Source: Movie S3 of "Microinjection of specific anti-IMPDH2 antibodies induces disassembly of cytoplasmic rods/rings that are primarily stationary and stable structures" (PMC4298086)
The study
The authors look at the behaviour over time of "rods and rings" (RR), cytoplasmic structures (rods 3–10 µm long, rings 2–5 µm across) containing the nucleotide-synthesis enzyme IMPDH2. In cultured mammalian cells they induce RR with drugs that interfere with GTP/CTP synthesis, then film live cells after antibody microinjection or with GFP-tagged IMPDH2.

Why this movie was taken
It is one of the live recordings of antibody-injected cells. COS-7 cells (green monkey kidney) were treated with 1 mM mycophenolic acid (MPA, an IMPDH2 inhibitor) for 24 h, then microinjected with rabbit anti-IMPDH2 antibody conjugated to Alexa 488 (green; marks IMPDH2, including RR). Red is the nucleus, stained with the DNA dye Draq5. Single panel, confocal, 37°C. Filming began 10–15 min after injection and lasted 10 min, one frame every 10 s (60 frames); playback is about 100 times real time. No clock is printed. Scale bar 10 µm.

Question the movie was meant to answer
In a live cell injected with this antibody, what do the position, shape, size and number of the green structures do, if anything, over ten minutes?

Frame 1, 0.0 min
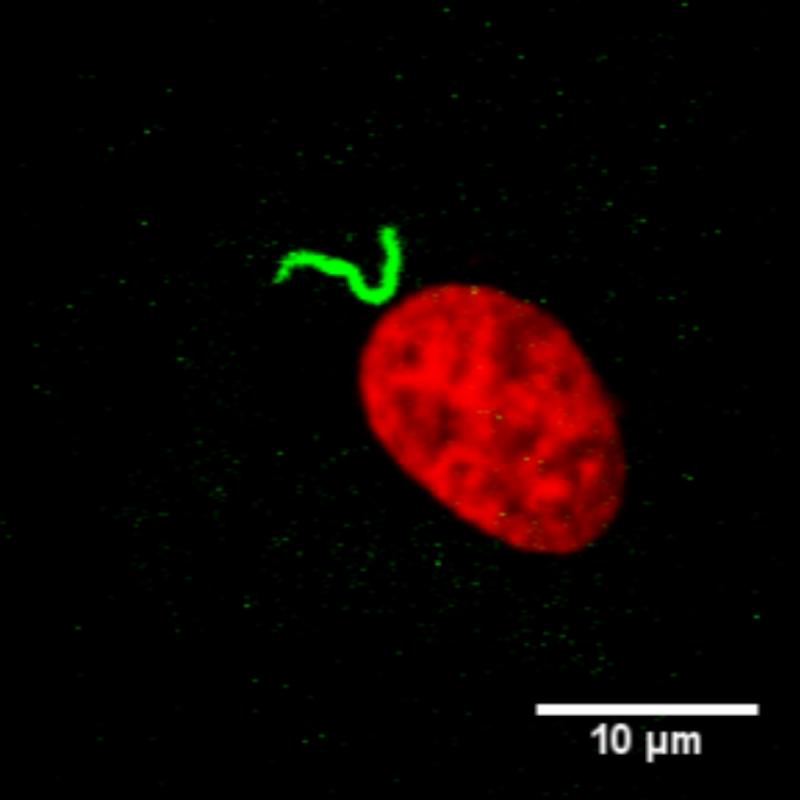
This COS-7 cell has spent 24 h with its IMPDH2 blocked by mycophenolic acid. IMPDH2 catalyses the rate-limiting step from IMP toward guanine nucleotides. Other work shows that when it is inhibited or GTP runs low, its octamers stack into filaments, which bundle into micrometre-scale rods and rings. Assembly may help cells retain IMPDH activity under GTP demand, though here the drug still blocks catalysis.

The cell is already in the assembled state. The injected anti-IMPDH2 antibody marks a single rod, about 9 µm along its contour, in the cytoplasm beside one end of the nucleus. The rod is bent into a tight U with a longer, wavy arm, so this bundle can adopt strong curvature; whether it is flexing now or fixed in that shape, one frame cannot say. The bend lies almost against the nuclear edge, but a single optical section does not prove attachment. The sparse signal elsewhere suggests little detectable diffuse antibody, though unassembled IMPDH2 could be too dim to see. The nucleus is a smooth oval with textured chromatin and no sign of condensation or fragmentation.

The movie tests whether such a polymer drifts, bends, grows, breaks or closes into a ring within ten minutes. The bivalent antibody might itself crosslink or stiffen it.

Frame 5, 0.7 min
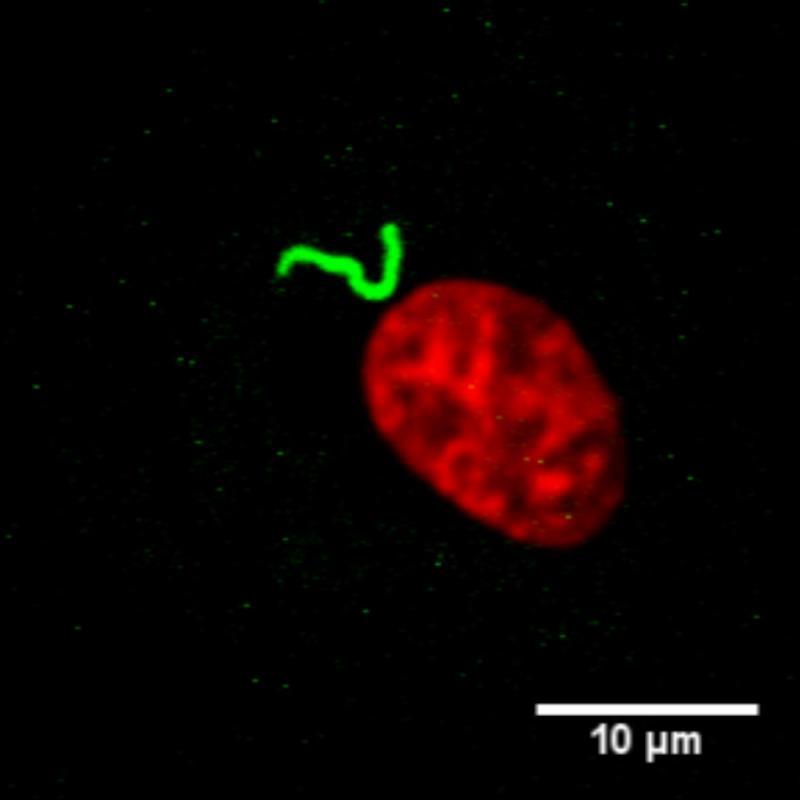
The IMPDH2 rod holds its form over these 40 seconds: the U-bend, the wavy arm and both free ends keep their layout, and it neither grows, breaks nor closes into a ring. It shifts by only about a quarter of a micrometre. The nucleus moves by a similar amount in the same direction, so this looks like shared drift of the cell or stage rather than transport of the rod along the cytoskeleton.

Rapid thermal flexing would change the curvature between frames, so the bend now looks more like a held shape than a passing one. A thick bundle of filaments, confinement by surrounding cytoplasm, or antibody crosslinking could each hold it; the movie cannot separate these. Such stability also gives no measure of subunit exchange, because IMPDH2 could swap in and out without altering the outline.

The Draq5 signal dims and its texture shifts slightly, probably through bleaching or a small focus change rather than chromatin remodelling.

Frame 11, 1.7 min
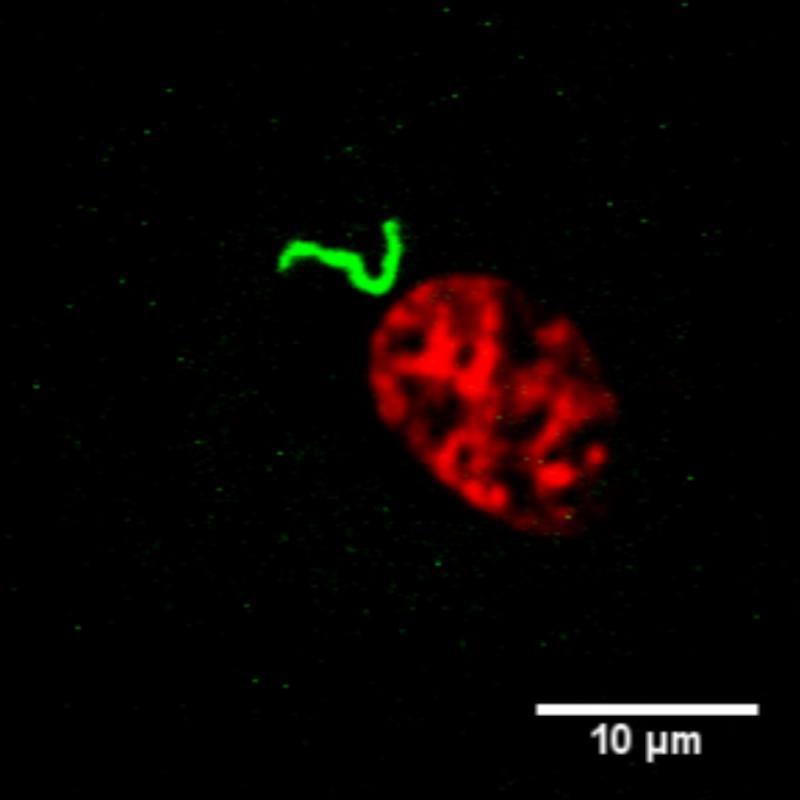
The IMPDH2 rod stays assembled and keeps its shape: the U-bend, wavy arm and both ends persist, with no growth, breakage or closure. It shifts about 0.3 µm, and the chromatin moves the same way by slightly more, so there is still no sign of directed transport. A curve held for 100 s favours a stiff or restrained bundle, with antibody crosslinking still a possible cause.

The nucleus changes more. From about 1.2 min its Draq5 signal separates into brighter clumps and darker gaps, while the side away from the rod fades and the outline narrows slightly. The main chromatin masses keep their places, so the section probably now cuts the nucleus at a different level. The rod keeps its width and brightness, however, so the nucleus may be tilting or shifting in height beside it rather than the whole field going out of focus. Real compaction remains possible, since Draq5 binds DNA and illumination can stress cells. Bleaching alone does not explain the rising contrast. Either way, the rod shows no matching response.

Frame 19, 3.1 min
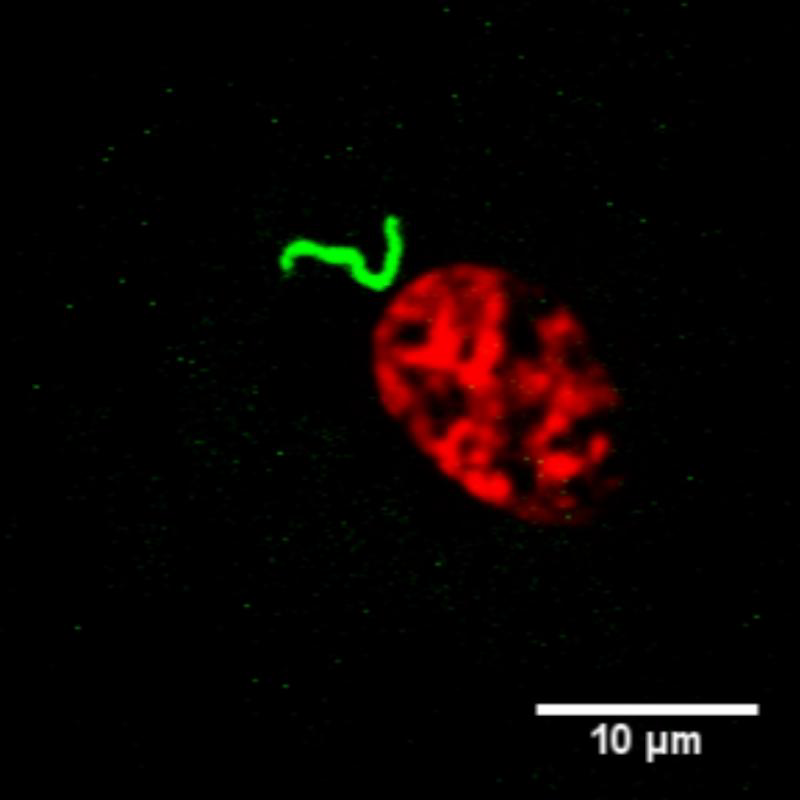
The IMPDH2 rod is still one intact, curved polymer after three minutes. Its U-bend, wavy arm and two free ends persist, with no clear change in length and no branching or ring closure. The rod shifts about 0.2 µm, while the chromatin masses shift roughly 0.4 µm in a similar direction. Most of this is probably shared drift. The excess could mean that the nucleus moves slightly independently of the rod, which would argue against rigid attachment, but a change in the level at which the nucleus is cut could contribute. The outer tip may hook slightly more, too little to count as flexing.

The nucleus now helps settle an earlier doubt. Its Draq5 signal breaks up most at about 2.2 min, then fills back in by 2.9–3.1 min, with the same chromatin masses in the same arrangement. Such quick reversal makes progressive compaction unlikely, and bleaching would not recover this way. A transient change in the level of the section through the nucleus fits better. Because the rod keeps its width and brightness throughout, a tilt or height shift of the nucleus is at least as likely as a focal shift of the whole field.

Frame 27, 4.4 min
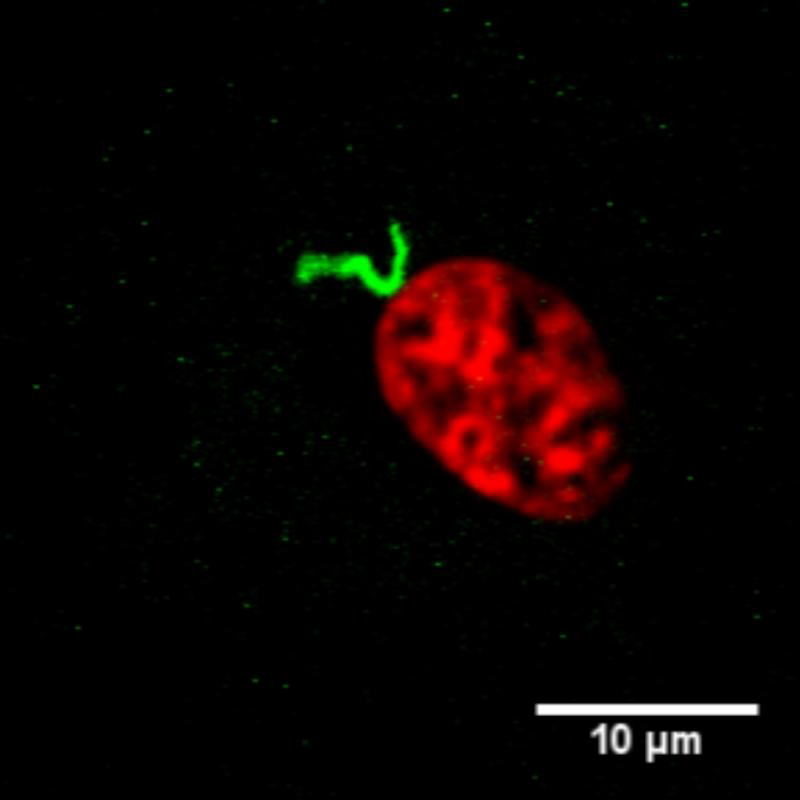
The IMPDH2 rod remains one piece, but it is now starting to deform and shorten. From about 3.6 min its outer arm draws in: the tip moves toward the bend, the wave flattens, and by 4.2 min the tip is speckled. Visible contour falls from about 8.9 to 8.2 µm and the antibody label on the rod by about a tenth. The dim, broad, grainy arm at 4.4 min is two successive positions of a moving arm averaged into one image, so it is not evidence of fraying. Loss of IMPDH2 from the outer end, retraction, or tilting of the arm out of the optical section could each shorten it; no diffuse rise is seen.

The bend moves about 0.4 µm toward the nucleus, while the chromatin keeps drifting slowly the opposite way, toward the rod. The gap between them, about 0.4 µm at 3.2 min, closes by 4.2 min. Shared drift therefore no longer accounts for all the motion. The rod is probably being moved or is bending in the cytoplasm as the nucleus comes up against it, although a change in section level could add to this. Apparent contact still does not show attachment.

The nucleus fills out toward a larger, smoother oval from about 3.6 min, as expected if the section approaches its widest level.

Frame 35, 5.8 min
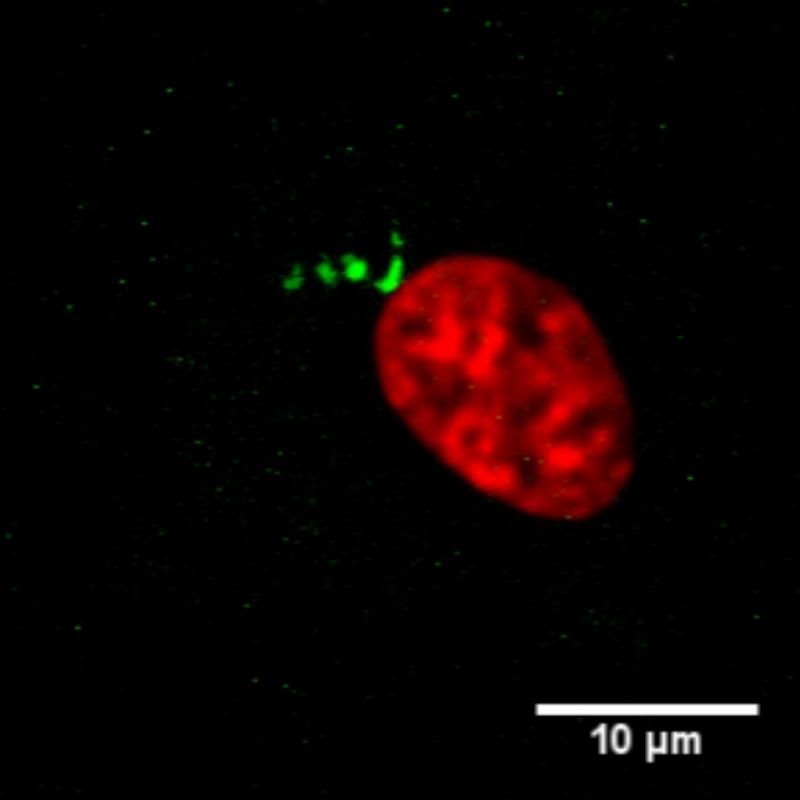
The IMPDH2 rod now breaks up, after first wasting away. From 4.6 to 5.3 min it is still continuous, but its visible contour shrinks from about 7.6 to 7.0 µm, both arms lose label and the inner tip tapers, while the bend stays brightest. By 5.3 min about a third of the label present at the start is gone from view. Uneven loss like this fits IMPDH2 leaving the ends, or parts of the rod tilting out of the section, better than uniform bleaching.

Between 5.3 and 5.6 min, about 20 s, the rod gives way to about five pieces along its former path: a bright piece at the bend, a faint remnant toward the inner tip, and three clumps along the outer arm. Visible label drops by a further 40% or so in this step. Gaps at several places at once fit severing at weak points better than end loss alone. Accumulated light damage or strain from antibody crosslinking are possible causes. No diffuse rise is visible, so the missing IMPDH2 is either too dilute to see or out of the section.

A wavy rod leaving the optical section could also look beaded. The chromatin blurs slightly but keeps its arrangement, so a large focal jump is unlikely and a small one remains possible. Rejoining would favour that explanation.

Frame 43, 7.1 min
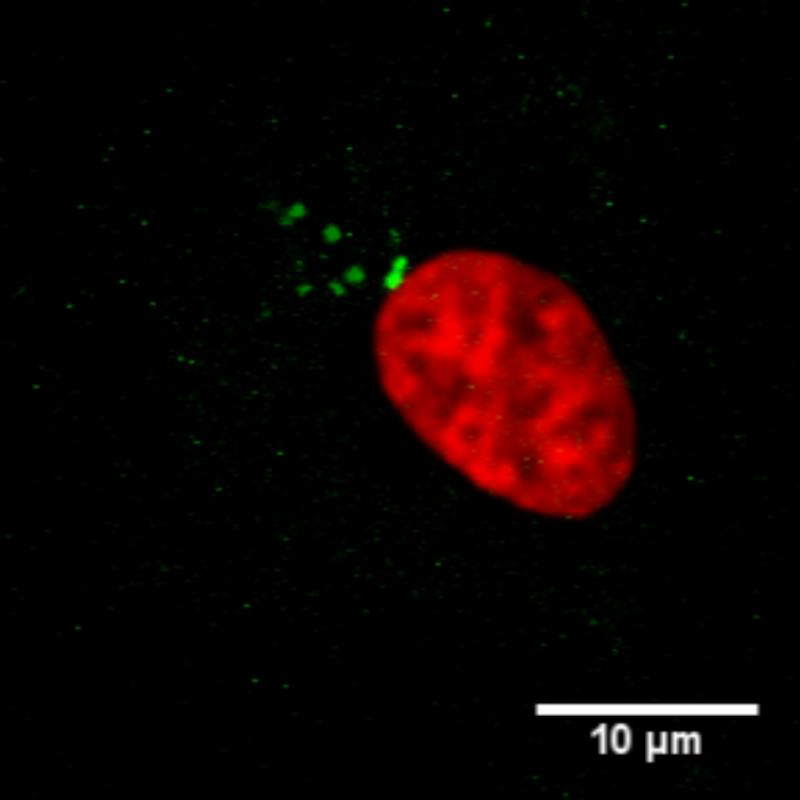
The IMPDH2 rod really has broken apart, because its pieces now shift independently. At 5.9 min the clumps still lie roughly along the old path, although the outermost has already moved about 0.6 µm. By 6.3 min the outer ones have left view, leaving one clump beside the bend piece. At 6.6 min a fragment appears beyond the old outer tip, and at about 6.9 min an irregular cluster lies some 3 µm off the path. This weakens the focus explanation: a defocused rod would keep its beads in line, and the chromatin pattern barely changes. The image at 7.1 min overlays two successive images, so its many small fragments overstate how many are present at once; besides the bend piece and the faint bit beyond it, two or three free pieces are seen at a time.

If the fragment at 6.6 min and the cluster at 6.9 min are the same, it travelled about 2.4 µm in some 20 s. That is probably too fast for passive diffusion of a particle this size in crowded cytoplasm, so motors or cytoplasmic flow may be carrying it. A different fragment entering the section is equally possible.

The bend piece stays against the nucleus, perhaps tethered or wedged there. Faint speckle rises briefly at 6.6 min, over the nucleus as well as the cytoplasm, then falls, so dissolution is not shown and fragmentation is the clearer reading.

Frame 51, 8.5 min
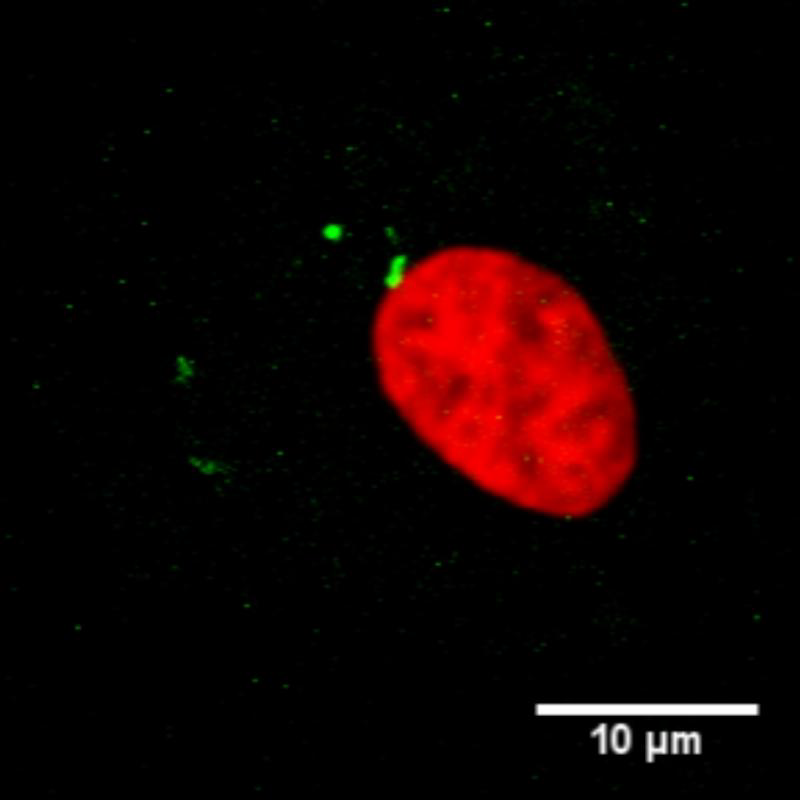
The broken IMPDH2 rod now has two kinds of remnant: anchored and apparently mobile. The bend piece against the nucleus, the faint bit beyond it and one compact round fragment, first seen at 7.3 min, stay put through 8.5 min. The other pieces are in a new place in every independent image, farther along the nuclear flank and away from it, reaching 10–12 µm from the bend. The two faint pieces at 8.5 min come from overlaid successive images, so they may be one fragment at two positions.

The clearest candidate for transport is a pair about 1.5 µm apart at 7.3 min; a similarly spaced pair lies nearly 4 µm away at 7.6 min and is gone by 8.0 min. If it is the same pair, it averaged about 0.2 µm/s over some 20 s, probably too fast for diffusion. Related enzyme filaments of CTP synthase move at 0.05–0.5 µm/s in fission yeast, carried along actin by a myosin V (PMC6292696); whether anything similar acts here is a guess. The stationary round fragment nearby argues against bulk cytoplasmic flow, unless it is anchored. Different pieces crossing the optical section could mimic the movement, and the images are too far apart to show pauses.

The total visible label no longer falls steadily but fluctuates as faint pieces come and go, while the bend and round pieces stay about as bright. This fits pieces crossing the section better than continuing dissolution, although undetected dispersal remains possible. The chromatin softens but keeps its arrangement.

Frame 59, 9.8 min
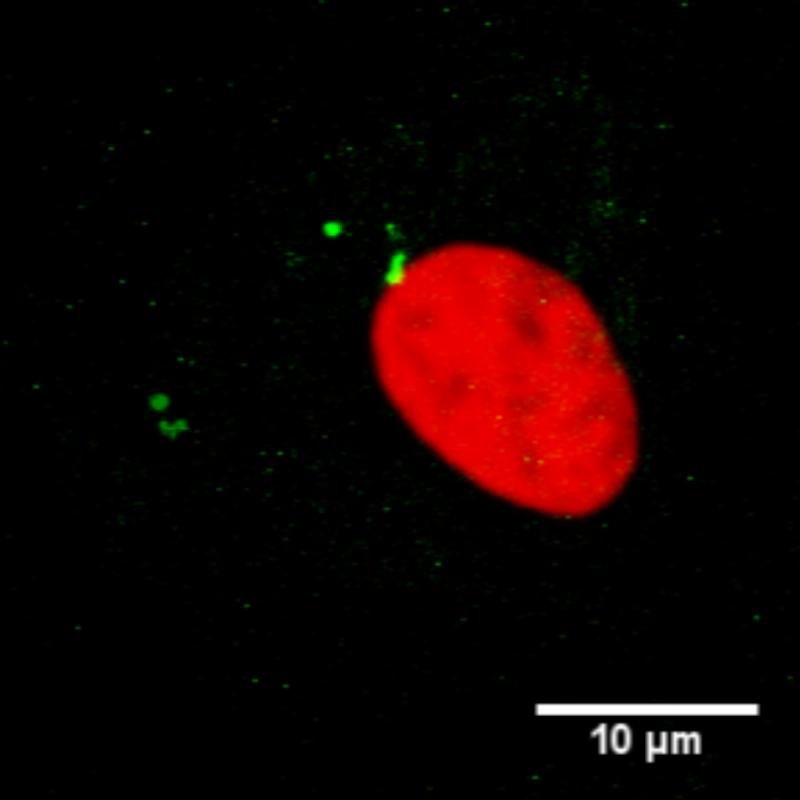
The remains of the IMPDH2 rod stay split between anchored and mobile pieces, with no sign of reassembly. The bend piece, the faint bit beyond it and the round fragment hold their places through 9.8 min. Farther out, a faint streak at 8.6 min is followed at 9.0 min by a compact clump with about four times its label, brighter than any single free piece since the break-up. IMPDH2 is unlikely to assemble that fast from such weak surroundings, so the clump probably entered the section from another level. Much of the label lost from view earlier may therefore still be assembled elsewhere in the cell.

By 9.3 min the clump is gone and a pair lies about 2.5 µm away. Nothing is visible there at 9.7 min, and by 9.8 min a similar pair appears roughly 3 µm farther along. Clump and pair could be one cluster opening up as motors carry it, or different pieces crossing the section. At 9.2 min clump and pair appear together at reduced brightness only because successive images are blended, so no splitting is seen.

The Draq5 signal brightens as its chromatin texture smooths and the nuclear outline fills slightly, probably because the section level keeps changing. Faint antibody speckle rises in and around the nucleus but not outside the cell, which could be dispersed IMPDH2, free antibody or a change of level; it is too weak to show that the rod has dissolved.

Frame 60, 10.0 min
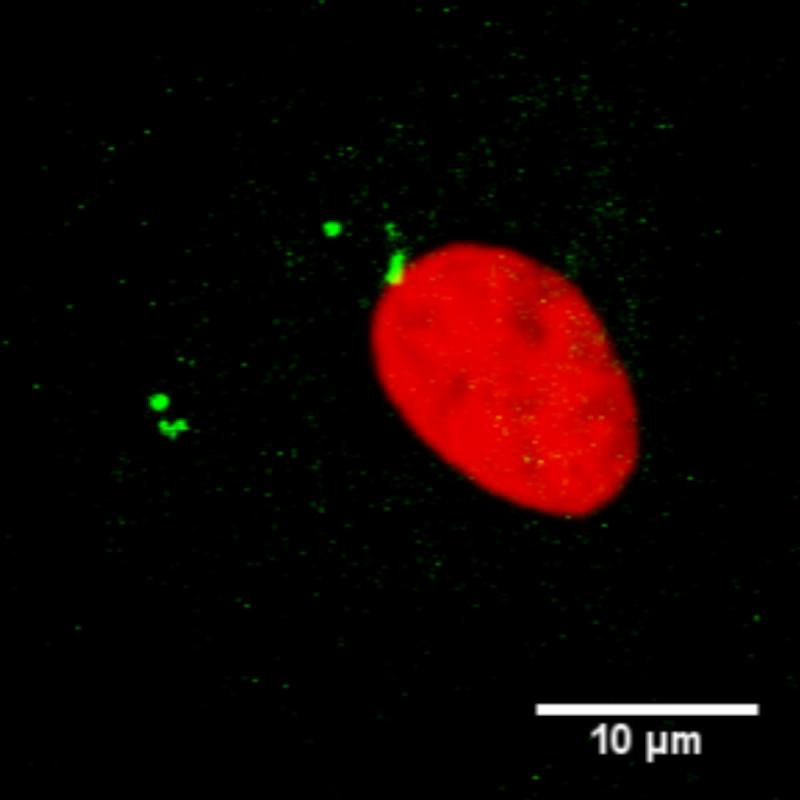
The remnants of the IMPDH2 rod end the movie with no rejoining or new rod growth. The bend piece, still against the nucleus about 12 µm from the outer pair, the faint bit beyond it and the round fragment do not move. The outer pair, one round and one irregular piece about 1.4 µm apart, brightens in place only because the preceding image was already half made of this last one. Added IMPDH2 or antibody is not needed to explain it, and whether the pair is at rest or moving cannot be told from one independent view.

Nor can the pair's arrival be explained from here: motors may have carried it, or it may have entered the section from another level.

Faint antibody speckle is now about twice as strong around and over the nucleus as at 8.3 min, especially along its far flank, while the background outside the cell stays flat. The signal therefore comes from the cell and could include dispersed IMPDH2, free antibody or a changed section level. Fragmentation remains better supported than dissolution; its cause is unresolved in this one cell.

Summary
IMPDH2 makes the rate-limiting step toward guanine nucleotides. From other work, inhibited IMPDH2 or low GTP leads its octamers to stack into filaments that bundle into rods and rings (PMC7018514). This MPA-treated COS-7 cell begins with one antibody-marked rod, about 9 µm long, bent beside the nucleus. The rod holds its shape and label through about 3.5 min, drifting only slightly. Its outer arm then draws in, and the bend meets the nucleus at 4.2 min. By 5.3 min the rod is still continuous, but visible length is about 7 µm and a third of its label is gone from view. By 5.6 min it has become about five pieces along its former path. From 5.9 to 7.3 min the fragments leave that path, which makes real breakage more likely than defocus. To the end, a bend piece stays against the nucleus and a round fragment sits nearby, while other pieces appear in new places up to about 12 µm from the bend. Nothing rejoins, and no ring forms. The nucleus stays intact; its changing Draq5 texture probably reflects mostly the level of the section. Alternate images are averages of their neighbours, so independent views are about 20 s apart on the stated time scale.

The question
In this cell, the rod keeps its size and shape for about three and a half minutes, shrinks over the next two, then breaks into several smaller structures, some of which scatter. The movie answers the question partly. Frames at 0.0 and 3.1 min show the stable rod, 5.3 min the shortened rod, 5.6 and 5.9 min the fragments near its former path, and 7.3 and 10.0 min the dispersed fragments. Fragmentation is well supported. Final number, total mass and individual paths are not, because pieces can leave the single optical section; a bright clump appearing at 9.0 min suggests that some do. Complete disassembly is not shown, since bright pieces remain. Nor is the cause. In the paper's companion recordings, one ribavirin-treated cell with the same antibody keeps its rod, another shows rods shortening, breaking and disappearing, and a structure marked by GFP-IMPDH2 without antibody stays whole. Antibody is therefore a suspect, but it does not always break rods, and drug, light, injection and label cannot be separated without a control antibody under matched conditions.

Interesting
1. The rod loses label unevenly for over a minute, mostly from its two arms, and then breaks at several places within about 20 s. This could mean that IMPDH2 leaves the bundle, or antibody strains it, until weak points fail together. I am fairly sure of the breakage, less sure of the earlier loss because the arms may have tilted out of the section, and unsure of the mechanism. Compare Fab fragments, whole anti-IMPDH2 and control IgG across light doses, using GFP-IMPDH2 and fast z-stacks.

2. Some fragments stay put while a similarly spaced pair seems to move nearly 4 µm in about 20 s (7.3–7.6 min). Motors could be carrying pieces: in fission yeast, CTP synthase filaments travel along actin with a myosin V at a mean of 0.15 µm/s (PMC6292696). Confidence is low, as fragment identity is uncertain and no pauses can be resolved. Track in 3D at one image per second with labelled actin and microtubules, with and without latrunculin or nocodazole.

3. Between 0.0 and 5.3 min the chromatin pattern shifts about 1.4 µm toward the rod, but the bend only about 0.7 µm. After 3.6 min the bend moves back toward the nucleus, and the gap closes by 4.2 min, as the rod begins to shorten. The nucleus might press on a rod held elsewhere, straining it. The relative motion is moderately certain; any link to breakage is a guess. Image the nuclear envelope, cytoskeleton and rod in 3D, and test whether disrupting nucleus–cytoskeleton links changes breakage.

